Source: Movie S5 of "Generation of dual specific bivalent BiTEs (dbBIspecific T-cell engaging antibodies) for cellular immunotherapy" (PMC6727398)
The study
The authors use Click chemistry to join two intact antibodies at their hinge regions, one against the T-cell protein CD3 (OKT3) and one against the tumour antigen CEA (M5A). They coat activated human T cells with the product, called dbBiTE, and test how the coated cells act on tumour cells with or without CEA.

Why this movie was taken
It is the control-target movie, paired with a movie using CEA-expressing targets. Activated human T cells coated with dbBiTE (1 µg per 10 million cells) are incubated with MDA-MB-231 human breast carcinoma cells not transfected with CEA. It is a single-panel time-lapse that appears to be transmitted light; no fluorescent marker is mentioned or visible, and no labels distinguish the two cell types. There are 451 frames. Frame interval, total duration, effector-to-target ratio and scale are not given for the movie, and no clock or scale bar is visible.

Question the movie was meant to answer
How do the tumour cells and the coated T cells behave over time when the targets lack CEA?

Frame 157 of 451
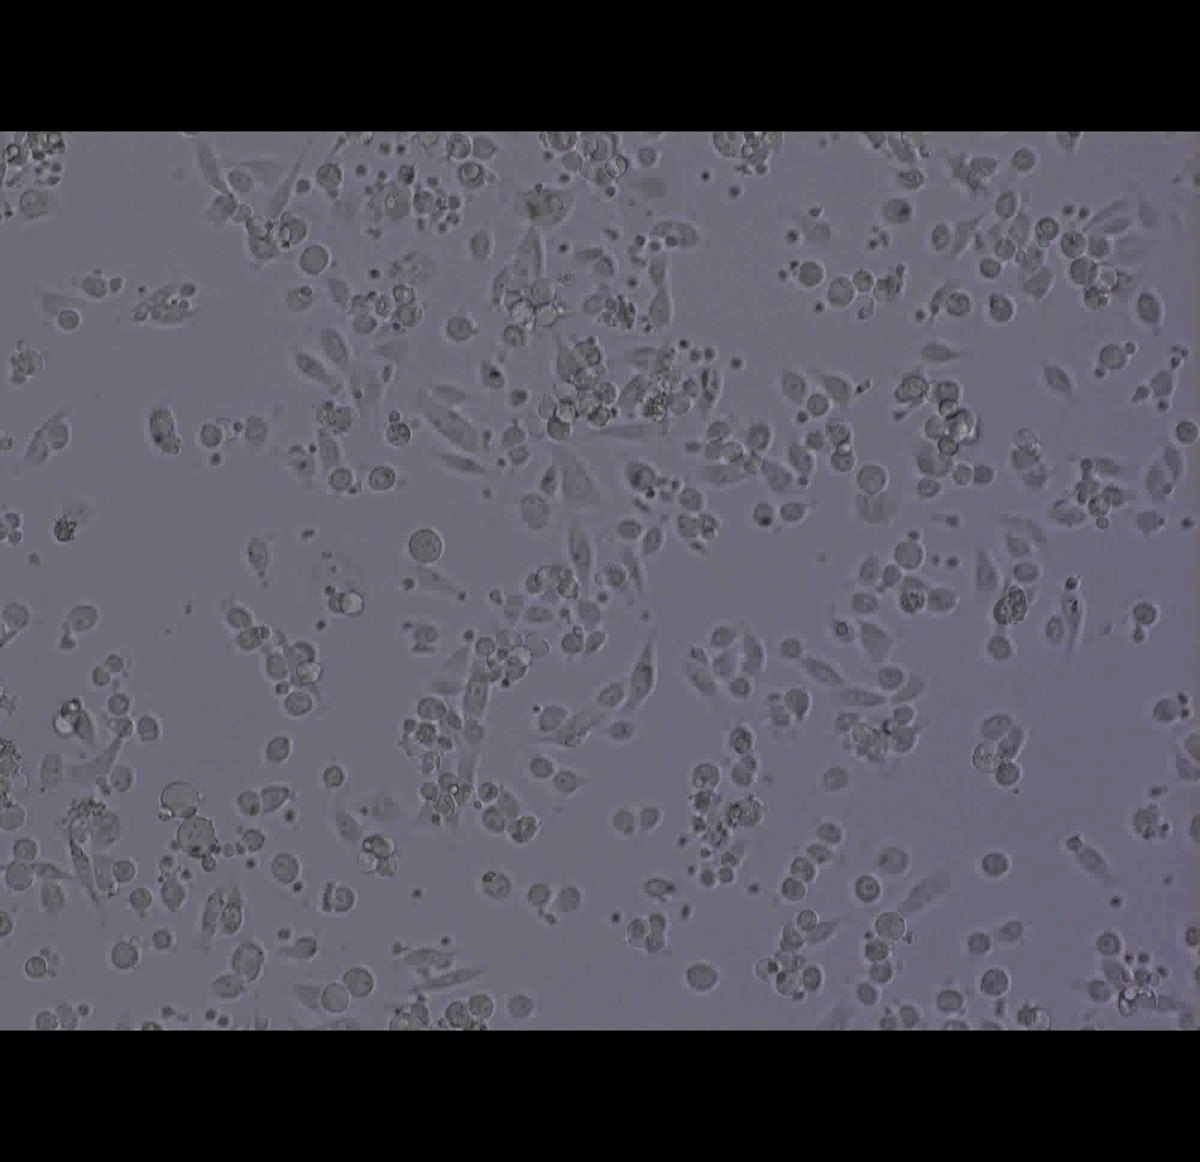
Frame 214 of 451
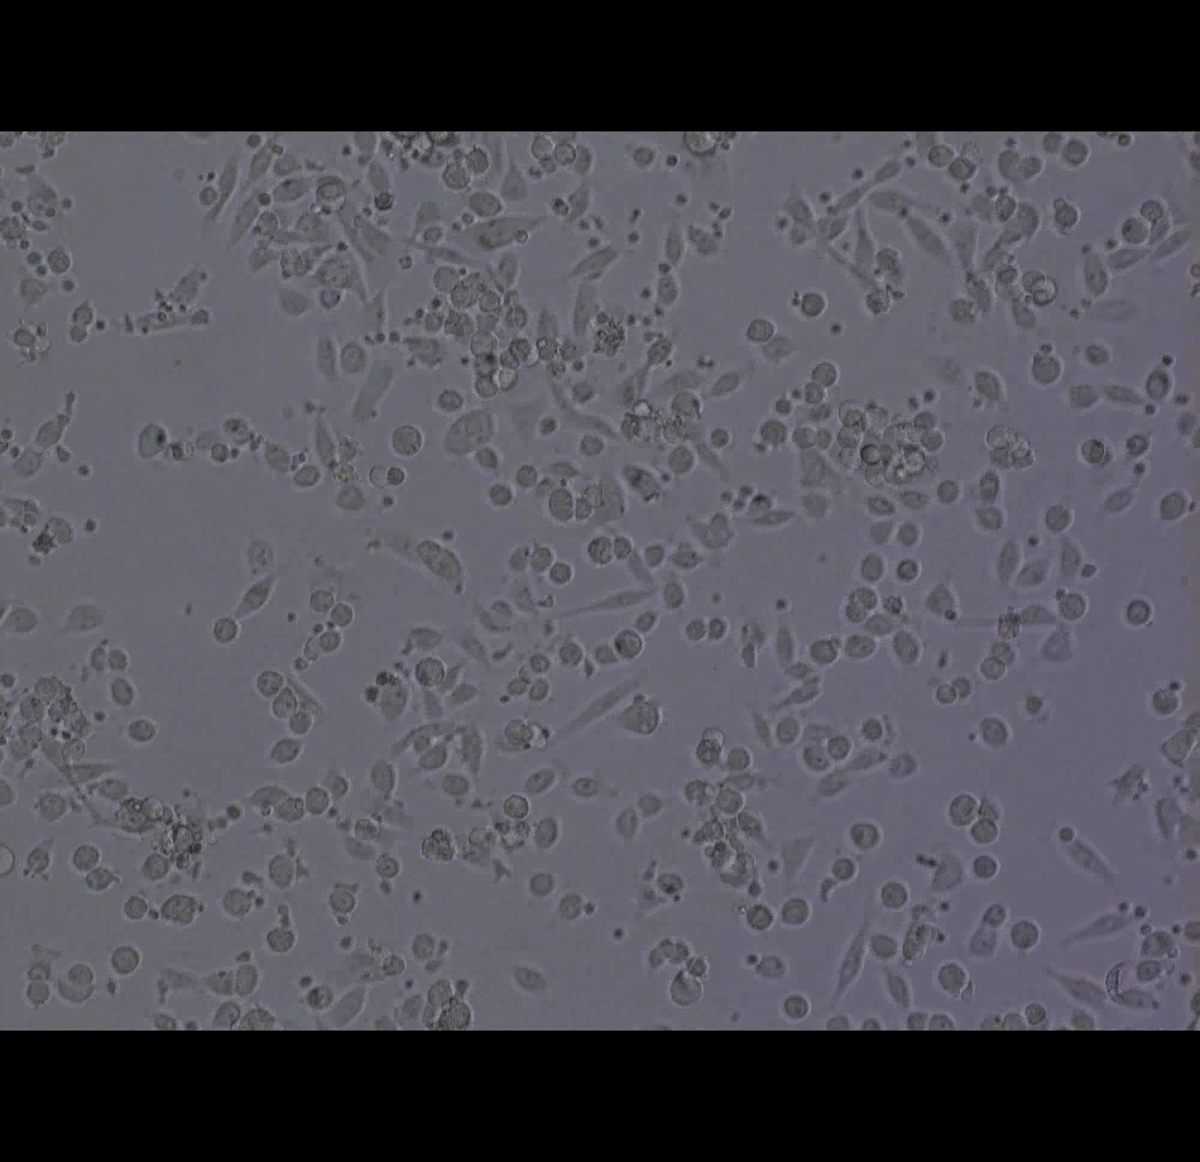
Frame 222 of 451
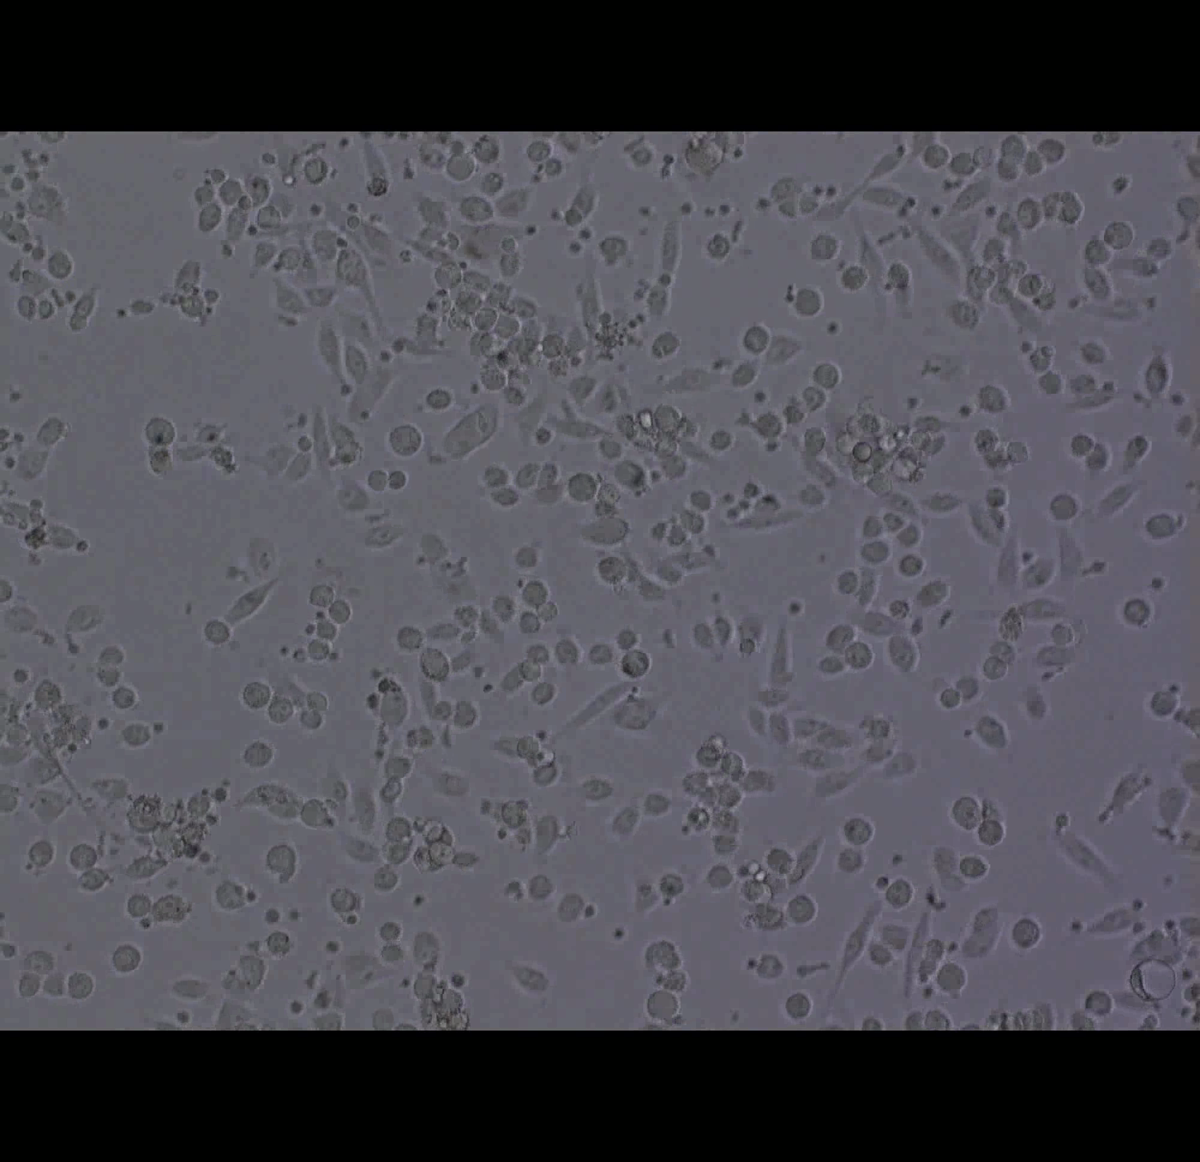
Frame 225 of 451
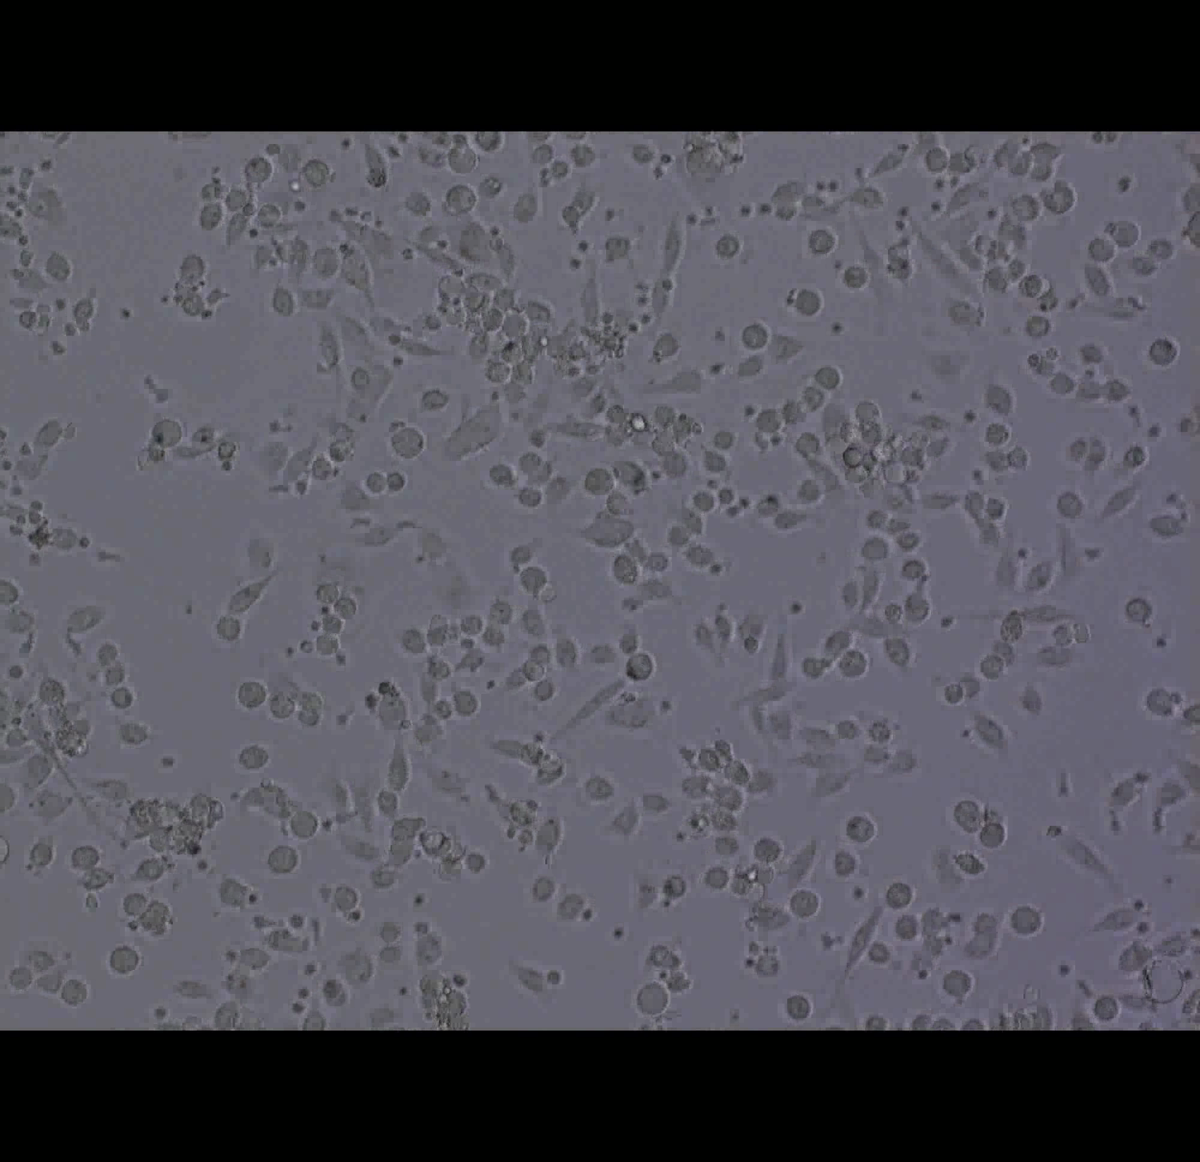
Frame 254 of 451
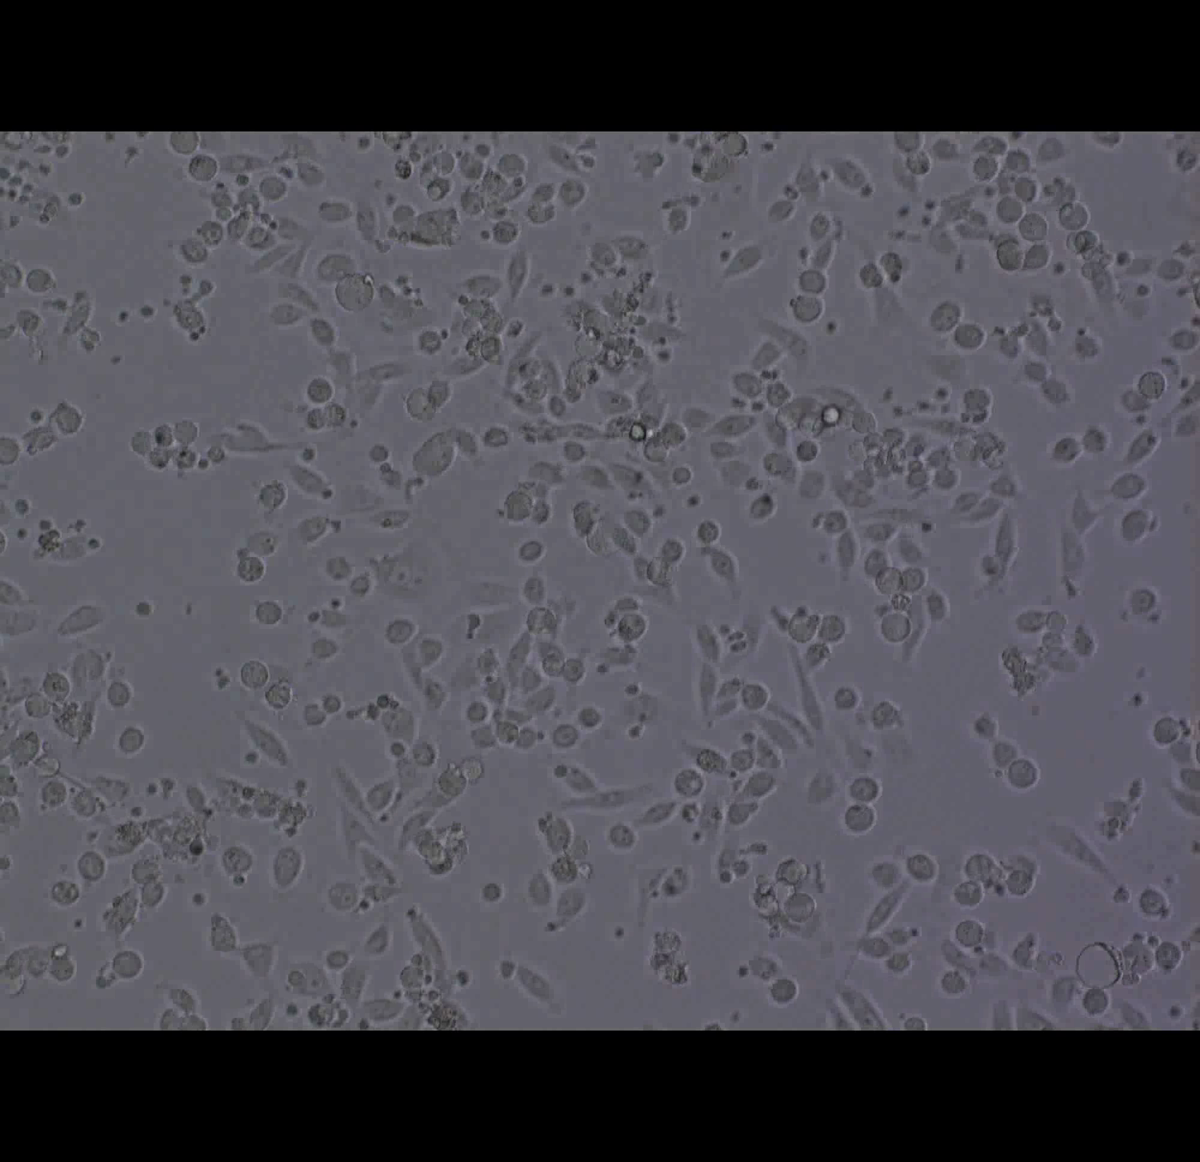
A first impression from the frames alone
A berry-like clump, easily read as dying cells, seems to open into separate T-cell-sized bodies. Seen: from about frame 157 to 219 a compact clump of fine dark knobs holds together with little movement. By frames 222-258 the same area holds a looser scatter of separate small dark bodies, similar in size to the small motile bodies elsewhere. Established: activated T cells form grape-like homotypic clusters through LFA-1 and ICAM-1, and then disperse. Inference: some granular clumps scored as injury may be T-cell clusters, held together by activation through bivalent OKT3 and not by CEA. Apoptotic bodies falling apart, or motile cells arriving as debris disperses, could look similar. The sheets are sampled, so clump and scatter are linked by position only.

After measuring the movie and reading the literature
Knobbly clump merges into passing tumour-cell group
One knobbly clump that seemed, in sampled frames, to open into separate T cells is run into by a moving group of tumour cells and mixed into it; most of the loose bodies that could be traced came from outside, two moved off its edge, and without dyes nobody can say which grains are T cells.

In an unlabelled culture a dying tumour cell breaking into blebs and a ball of adhering T cells can look alike. The first reader suggested that one knobbly clump in this CEA-negative control was a T-cell ball, because it seemed to open into T-cell-sized bodies. What the grains are, whether anything is dying, and whether OKT3 or LFA-1 matters cannot be tested here: there is no dye and no blockade.

The clump is real and compact from about frame 157 to 224. Earlier, at 138-147, it resembles one granular ovoid of tumour-cell size, though compression is heavy there.

Stepped through, the loosening coincides with a collision. In this one clump, rounded tumour cells arrive from the left, touch it at 226-230 and are mixed with it by 233-236, while a spindle cell above rounds up. The merged mass is still granular at 258-296.

Where do the loose bodies come from? I tracked dark T-cell-sized bodies over frames 200-245. Of 12 labelled at frame 240, 4 had been outside, 6 appear inside the merged area with no resolvable origin, and 2 link back to the clump's edge and end farther out. Those two go against a simple "nothing leaves" reading, although one may have arrived as a streak at 201. Tracks were short. So release of many T cells is not shown, but freeing of a few edge cells is possible.

Size helps little. Knobs have a median width of 4.1 px against 7.7 px for isolated small bodies and 7.0 px for touching ones. Yet digitally packing real isolated bodies brought their median down to 4.7-6.1 px. The clump is finer still, like another granular cell-sized body (4.2 px), but some knobs near 178 are T-cell-sized.

None of 3 other granular clumps sampled in this movie was seen opening. In the CEA-positive movie, those enlarged grow and compact.

The paper's Figure S4 already shows clumps on CEA-negative cells with control and anti-CD3 T cells, and Figure 4c shows background release from such targets. The nearest paper opened, PMC6143661, shows LFA-1/ICAM-1 T-cell clusters and their reversal. What is left is an anecdote.

Verdict: the clump is there; dispersal into T cells is not established. Debris of a tumour cell with T cells at its edge is my best guess (about 50%), a mixed nest next (33%), a dispersing T-cell cluster less likely (12%). That unlabelled clumps should not be scored as death is sound but ordinary advice.

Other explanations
1. Mixed nest: T cells gathered on a dying tumour cell, about 33%. For: T-cell-sized bodies sit on its edge, and two move off as it is disturbed. Against: the fine grain dominates. Not separable from the best explanation without a dye.
2. T-cell homotypic cluster dispersing (first reader), about 12%. For: some T-cell-sized knobs; 2 edge bodies move outward and 6 are unresolved; such clusters and their reversal are known. Against: 4 loose bodies came from outside, fine texture, and the spread material joins a tumour-cell group.
3. Display artefact alone, under 5%. For: strong compression blocks and brightness jumps at 157, 257 and 328. Against: the clump persists through clear frames, with no duplicate frames and little drift.

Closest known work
PMC6143661 (opened), nearest: activated mouse CD8 T cells form LFA-1/ICAM-1 clusters, and blocking antibodies reverse formed clusters. Same: cluster and dispersal. Differs: identified T cells and deliberate blockade, no tumour-cell collision.
PMC10563152 (opened): label-free detection of apoptotic bodies in dyed T-cell/melanoma nanowells. Same: granular fragments read as death. Differs: no clump dispersal in the passages read.
PMC6727398 (opened): source paper.
PMC8771540 (search result only): CEA-CD3 engagers on organoids by time-lapse, with labels.
Left as new: only an anecdote, one unlabelled clump broken up by a tumour-cell group.

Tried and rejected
My earlier statements that no body leaves and that the round body on top stays put were withdrawn after tracking: bodies 42 and 2 end farther out. Template tracking of the clump slipped and was dropped. Scale-space sizing hit its 3.4-px floor; the first profile-width script returned nothing and was rerun. The width test looked decisive until packed-cell simulation made it weak. Two further fields held groups of round tumour cells, not comparable granular clumps, and were not counted.

